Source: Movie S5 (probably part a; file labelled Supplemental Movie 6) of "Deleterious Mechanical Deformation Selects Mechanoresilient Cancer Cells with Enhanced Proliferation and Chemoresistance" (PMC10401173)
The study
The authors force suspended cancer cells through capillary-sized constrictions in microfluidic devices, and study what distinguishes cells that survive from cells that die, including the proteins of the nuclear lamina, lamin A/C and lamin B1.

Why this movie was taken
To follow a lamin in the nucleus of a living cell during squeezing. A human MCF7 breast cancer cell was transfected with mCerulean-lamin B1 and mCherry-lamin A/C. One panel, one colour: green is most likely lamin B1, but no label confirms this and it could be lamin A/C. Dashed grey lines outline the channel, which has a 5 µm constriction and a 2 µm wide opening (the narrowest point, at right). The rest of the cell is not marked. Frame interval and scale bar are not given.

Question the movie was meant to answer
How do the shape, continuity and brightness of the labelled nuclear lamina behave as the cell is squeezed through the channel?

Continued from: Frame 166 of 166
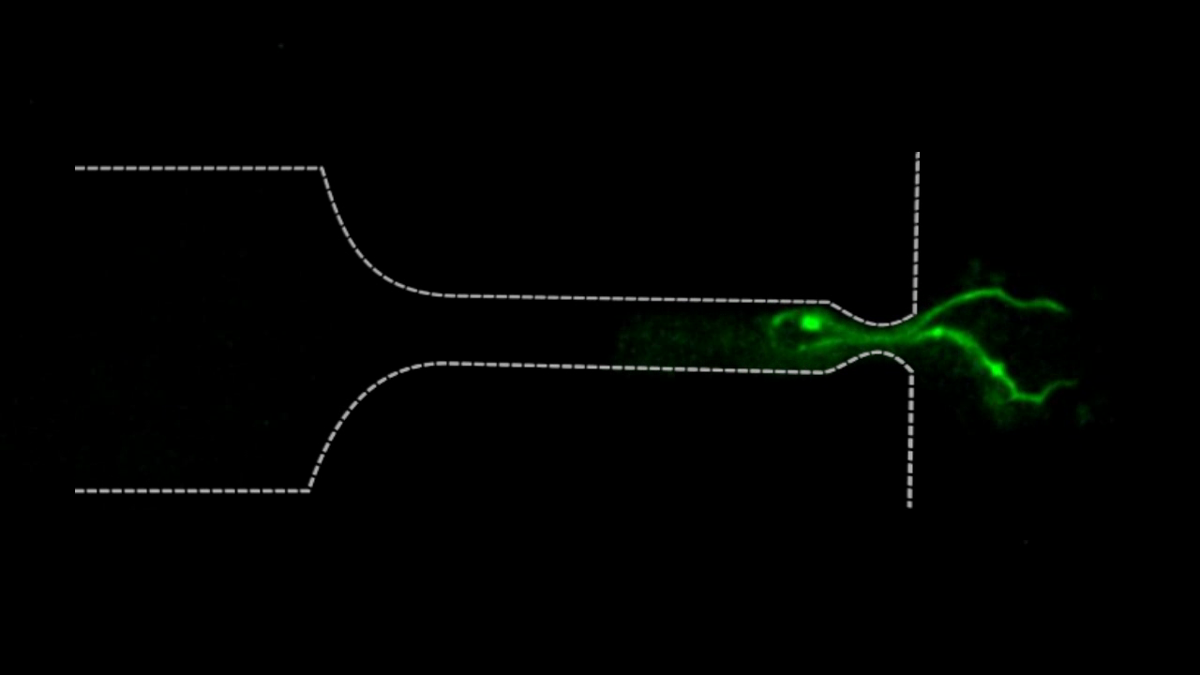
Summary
The nuclear lamina is a meshwork shell that must deform when flow forces a nucleus through gaps narrower than itself. No frame interval is given, so times are frame numbers. The nucleus enters the 5 µm channel front first (frames 1-6) and forms a dumbbell. It then advances by creep and sudden slips (6-56) as its rear lobe narrows from about 8.5 to 3.4 µm, so rear yielding probably limits entry. The lamina bends, slides and gathers along its lower side, while its leading cap fades to about half the brightness of the rear (28-56). Once inside, the nucleus moves quickly as a rod (56-62).

At the 2 µm opening the front becomes a cone (63), then reopens beyond it (71). Contents probably flow forward through the pinched neck, swelling the emerged lobe from about 4 to nearly 9 µm (71-101). The leading lamina, still the weakest part, parts at frame 97. The gap grows gradually to about 4 µm by 114 and 5 µm by 138. Diffuse lamin appears beside the rear lobe from about 94 and in the channel behind from about 106. The nucleus then stays lodged, with kinked free lamina edges and no visible closure (138-166).

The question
The movie answers partly. Shape is clear: the nucleus goes from an indented oval (1) to a dumbbell (36), a rod (62), then an hourglass whose front opens (71-101). The lamina stays traceable through the 5 µm channel, though the faint front at 60-63 could hide small gaps. It loses visible continuity beyond the 2 µm opening (97), and the gap persists to 166.

Brightness is uneven. The gathered lower band and flanks stay bright, the leading cap fades from about frame 28 long before it parts, and diffuse signal rises at and behind the rear from 94-106. Focus, tilt and overlapping sheets prevent reading brightness as lamin amount. The companion recording of the same nucleus carries mCherry-lamin A/C, so the lamin here is lamin B1. Membrane rupture and the cell's survival remain unresolved.

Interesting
1. The lamina parts in the re-expanding front lobe, not in the pinched neck, and at the cap that had been fading since entry. Lamin A/C weakens at the same place. Lamin B dilution at the leading, curved tip is known from pipette aspiration (PMC8928808), so entry may prepare the weak patch that swelling then tears. I am fairly sure of the location and the earlier fading, but not the cause. Volumetric imaging with membrane and chromatin markers would separate tearing from tilt.

2. Diffuse lamin B1 appears under the rear lobe within a few frames of the front opening, then spreads about 10 µm behind, opposite the visible gap; lamin A/C appears behind too. A second breach on the rear underside is possible. I am fairly sure of the signal and its timing but unsure of its source. An NLS reporter, an ER marker and photoactivation of rear lamin could distinguish leakage, ER spread and envelope tilted into view.

3. The lower lamina slides relative to the upper side, and its gathered band passes the 2 µm opening without visibly relieving the front. Slack may not be shared across the shell. I am moderately sure, because rotation could mimic sliding. Photobleached marks on the lamina, tracked in three dimensions, would test it.

